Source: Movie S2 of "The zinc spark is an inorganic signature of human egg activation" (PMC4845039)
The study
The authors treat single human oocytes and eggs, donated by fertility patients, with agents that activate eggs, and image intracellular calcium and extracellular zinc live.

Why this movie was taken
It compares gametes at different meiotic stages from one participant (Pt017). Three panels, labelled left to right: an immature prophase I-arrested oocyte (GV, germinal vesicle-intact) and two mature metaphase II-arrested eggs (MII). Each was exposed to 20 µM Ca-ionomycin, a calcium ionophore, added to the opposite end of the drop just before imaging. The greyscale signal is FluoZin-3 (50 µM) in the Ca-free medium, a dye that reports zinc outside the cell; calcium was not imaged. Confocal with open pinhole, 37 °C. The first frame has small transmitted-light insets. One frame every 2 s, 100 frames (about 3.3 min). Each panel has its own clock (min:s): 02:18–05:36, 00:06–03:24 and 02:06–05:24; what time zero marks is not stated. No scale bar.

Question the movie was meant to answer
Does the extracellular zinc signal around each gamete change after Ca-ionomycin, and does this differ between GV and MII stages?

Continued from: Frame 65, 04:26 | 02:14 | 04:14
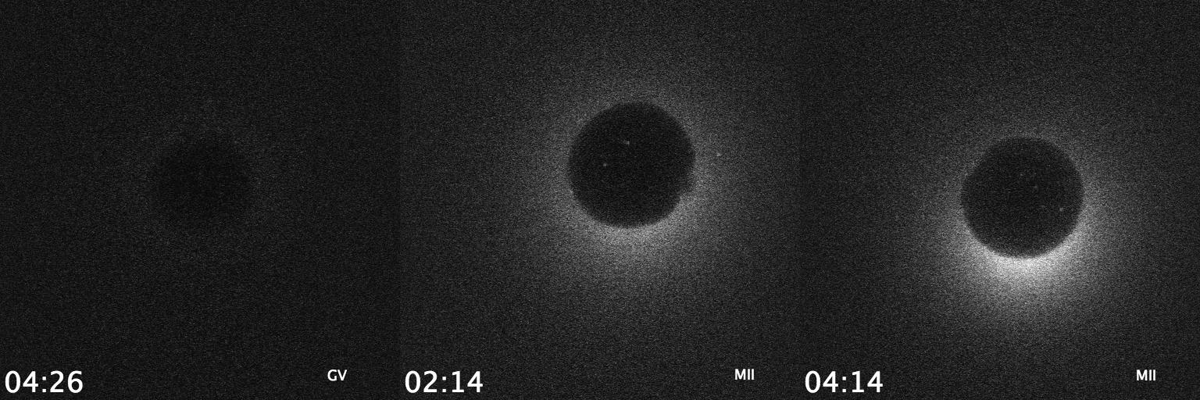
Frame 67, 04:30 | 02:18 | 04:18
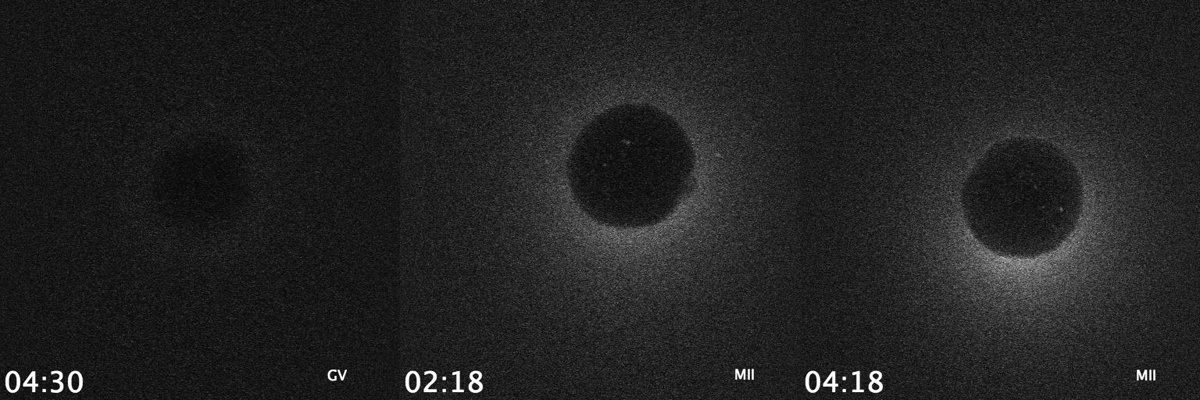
Zinc secretion has largely run down in both MII eggs, leaving diffusion to disperse what they expelled. In the third egg, the far-pole cap of FluoZin-3 signal dims and softens steadily over 4 s while a broad halo persists. A zinc cloud tens of micrometres wide should thin within seconds once its supply falls, so the fade needs no active removal. Some signal still clings to the far cortex, perhaps a last trickle of exocytosis or zinc leaving the zona slowly.

The first egg, which closed its ring earlier, is further along: its halo is weaker and more even. Neither egg starts a second burst, as expected if calcium has fallen or ready vesicles are spent; the movie cannot say which. Both interiors stay dark, so the eggs appear intact.

The GV oocyte has completed its own weak sweep: its far pole is now as bright as its flanks while its crest fades. The crossing took about 23 s, close to the third egg's pace, yet the signal is only about 4% of the MII peak. Ionophore therefore reached this cell and probably triggered the same kind of advancing secretion, with much less zinc released.

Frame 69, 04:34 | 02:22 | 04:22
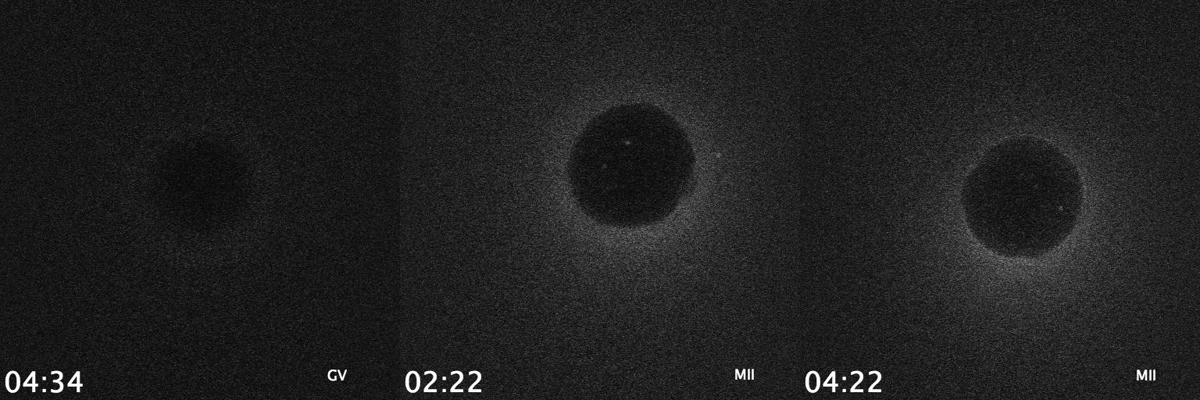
Both MII eggs are in the tail of zinc release, with the third egg now catching up to the first. Its far-pole cap of FluoZin-3 signal dims through both 2 s steps and leaves a shallow crescent, while the first egg's halo thins more slowly and becomes nearly even. A fast early fall followed by a slower one is what diffusion gives once a burst ends.

The glow is still highest near each surface, but this does not require continuing supply: zinc released from a whole shell stays most concentrated at that shell as it spreads, and free diffusion of zinc-bound dye would give a decline of about this speed. Residual exocytosis or slow loss from the zona may add a little.

Neither egg starts a new burst, and both interiors stay dark, so there is still no sign of lysis. The GV oocyte's weak release is now brightest at its far pole, with its crest well down, repeating at a few percent of the strength the order seen in the eggs. A steady leak or dye held at the zona would not travel from one side to the other like this.

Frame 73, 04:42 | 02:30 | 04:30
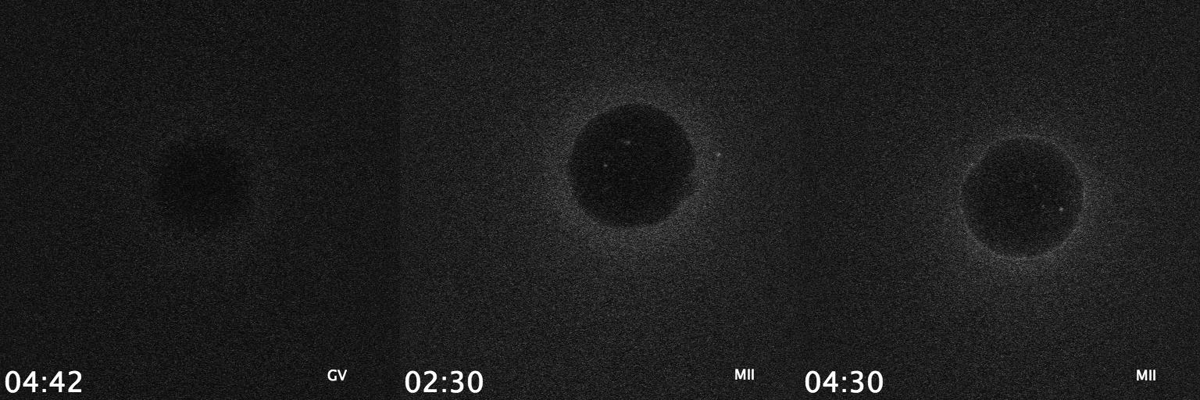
Both MII eggs have almost stopped adding zinc to the medium, and what they released keeps thinning. The third egg changes most: its far-pole crescent of FluoZin-3 signal fades over these 8 s into a weak, nearly even halo, so the last region to secrete no longer stands out much. The first egg's halo also dims but stays broader and slightly stronger, even though its ring closed earlier. It may have released more zinc or be retaining it longer, though imaging depth could also differ.

As the third egg's halo clears, its thin rim reappears around the whole circumference. This supports dye or zinc held at the zona or egg surface. The remaining glow around both eggs is still well above the pre-burst rim and band, so most of it is released zinc that has not yet dispersed.

Neither egg fires again, and both interiors stay dark, so dye exclusion has outlasted the burst. The GV oocyte's faint halo is shrinking too, last at its far pole, so its release was also a transient.

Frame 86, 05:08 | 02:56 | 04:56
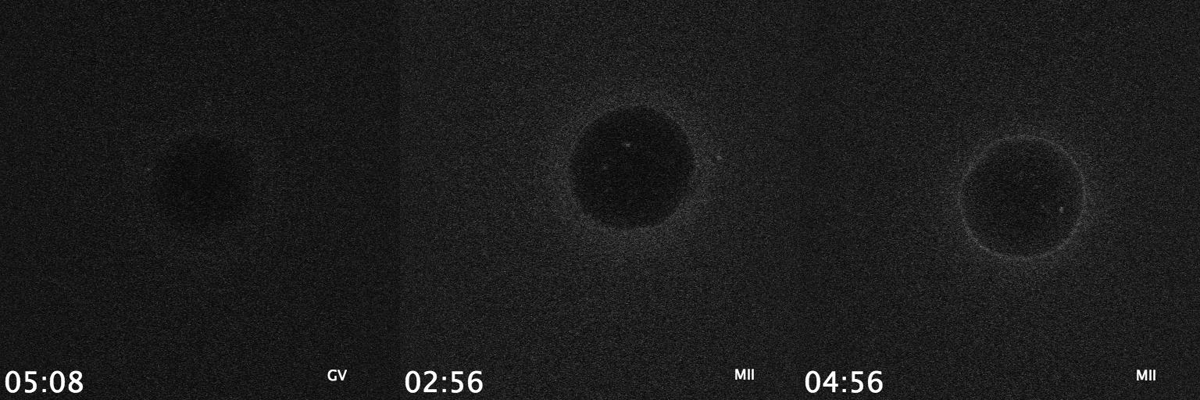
Both MII eggs have become quiet: no new zinc secretion appears over these 26 s, and the earlier release keeps diluting. The third egg's FluoZin-3 halo is weak but not gone, and its rim, visible around the whole circumference, is brighter than before the burst, perhaps because some zinc is held at the surface or zona. The first egg's broader halo fades slowly towards the faint band it had before the burst, with no patch brightening again. Each egg has therefore made one sweep in this record. That fits mouse eggs, in which Ca-ionomycin gives one large calcium transient and one zinc spark (PMC4796984), but the window is too short to exclude late repeats. Both interiors stay dark, so the plasma membranes still appear intact.

The first egg's notch becomes harder to see as the zinc-bound dye thins, supporting a silhouetted polar body.

The GV oocyte's weak halo has also largely faded, and it has not fired again. Its blurred edge suggests a focal plane away from its equator, which could make its release look somewhat weaker than it was.

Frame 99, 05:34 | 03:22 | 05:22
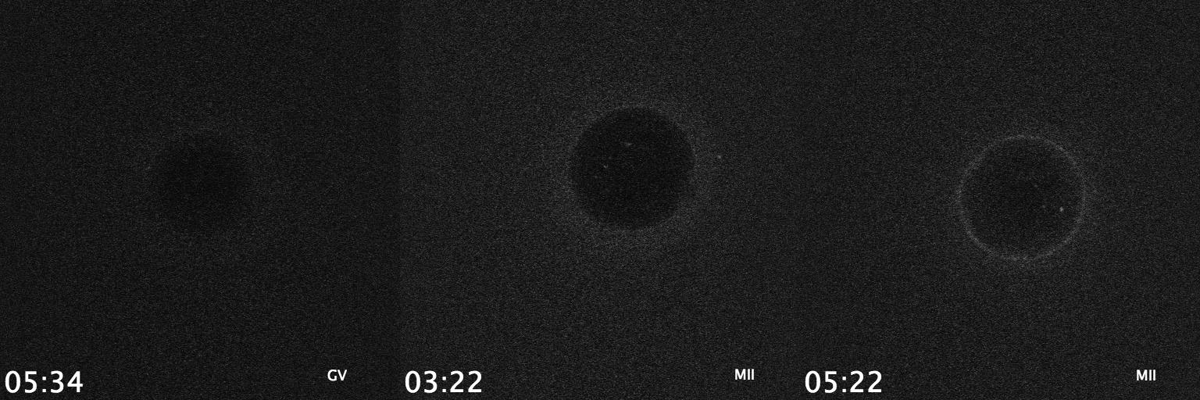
Both MII eggs stay quiet for another 26 s. The first egg's FluoZin-3 halo thins slightly towards its pre-burst band, and the third keeps a faint halo and a rim still somewhat brighter than before release. Neither has fired again in the 70 s or so since its secretion ring closed, and both still exclude the dye. The movie therefore supports one self-limiting sweep of zinc secretion per egg, but not whether spent vesicles or falling calcium ended it. Activation itself is not shown, since meiotic exit takes much longer.

The GV oocyte has returned close to baseline after its single weak sweep, seen between about 04:06 and 04:40. Its response kept the order and pace of the MII bursts but reached only about 4% of their brightness. In mouse, total zinc rises by about half during maturation (PMC12698087), so if human oocytes are similar, zinc uptake alone would probably not explain so large a gap. The calcium response, the vesicles ready to fuse or their coupling may also mature. With one oocyte, blurred and perhaps off its equator, and no calcium signal, the movie cannot say which.

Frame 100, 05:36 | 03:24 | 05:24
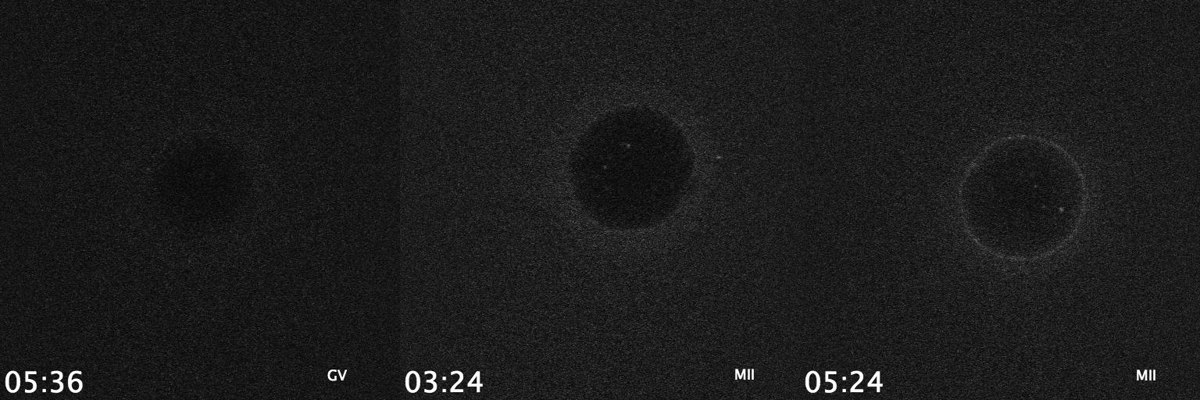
None of the three gametes visibly changes its zinc secretion over these last 2 s, so the record ends with all three quiet after one sweep each, strong in the MII eggs and very weak in the GV oocyte. The first egg keeps its weak FluoZin-3 halo and the third its rim. One punctum over the third egg looks sharper, but this is within its usual flicker and no zinc spreads from it.

A very faint glow also remains all round the third egg, just outside its rim; this is probably the last of the released zinc, or signal held in the zona.

All three cells still exclude the dye, so the zinc they lost is best explained by regulated secretion rather than rupture. In this one participant's gametes, release was detected at both stages and was far larger at MII.

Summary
Each gamete appears to keep a releasable zinc pool, probably in cortical vesicles, and to secrete it when calcium rises. Ca-ionomycin can carry calcium in even in Ca-free medium (PMC4796984), although calcium was not imaged here. FluoZin-3 reports no detectable release for roughly the first 100 s of the recording. Both MII eggs then start secreting on the same-facing side, by 01:46–01:48 in the first and 03:46–03:48 in the third.

Zinc secretion advances along both flanks as the starting region fades. It converges at the far pole by 02:04–02:08 and about 04:12 respectively, a sweep of about 17 s and 23 s. Secretion then runs down and the released zinc dilutes, approaching baseline by 02:56 and 04:56. The GV oocyte makes a very weak version of the same sweep: a faint rise starts at about 04:06 on the same-facing side, reaches the far pole by 04:30–04:36 and then fades. It reaches only about 4% of the MII brightness. No cell fires again in the record, and all keep excluding the dye, which favours exocytosis over rupture. The movie shows neither what drives the sweep nor whether the eggs leave meiosis.

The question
Extracellular zinc rises transiently around all three gametes after Ca-ionomycin, strongly around both MII eggs and only faintly around the GV oocyte. The movie answers clearly that these three gametes differ in amount, but only partly whether meiotic stage is the cause. The frames at 01:48 and 03:48 show MII release starting beside dark, intact interiors, those at 02:04 and 04:04 show it spreading, and those at 02:18 and 04:18 show it fading. The matching GV frames, 04:08 to 04:34, show a faint signal passing from one side of the oocyte to the other, so this cell did respond. There is one GV oocyte, with a blurred edge that may lead to underestimating its release, no calcium signal and no untreated control. Its clip begins at 02:18, so an earlier event cannot be excluded.

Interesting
1. Zinc secretion sweeps around the cells at roughly 7–10 µm/s, assuming a 110 µm diameter, and even the weak GV response keeps this pace. A regenerative calcium wave could drive it, as could an advancing ionophore front. In the paper's companion movie of another egg, calcium rises first on the side where zinc appears first and both cross to the far side, but that does not separate the two. I am confident of the sweep, not its driver. Imaging calcium and zinc together, with ionophore applied from different sides or uniformly by uncaging calcium, would separate them.

2. Each region appears to secrete for only seconds, since the crest fades while the flanks rise. In the companion movie, zinc falls to half its peak by about 40 s while calcium stays above half until nearly 80 s, so spent vesicles are a better guess than falling calcium. I am fairly confident of the local decline, less of its cause. A second calcium pulse, with vesicle counts before and after, would test this.

3. The GV oocyte secretes in the same order but releases far less zinc. In mouse, total zinc grows by about half during maturation (PMC12698087), which would probably not explain such a gap alone, so the calcium response or vesicle readiness may mature too. Confidence in the weak release is high, in its cause low. Measuring calcium and vesicle zinc in GV and MII cells given the same stimulus would test it.

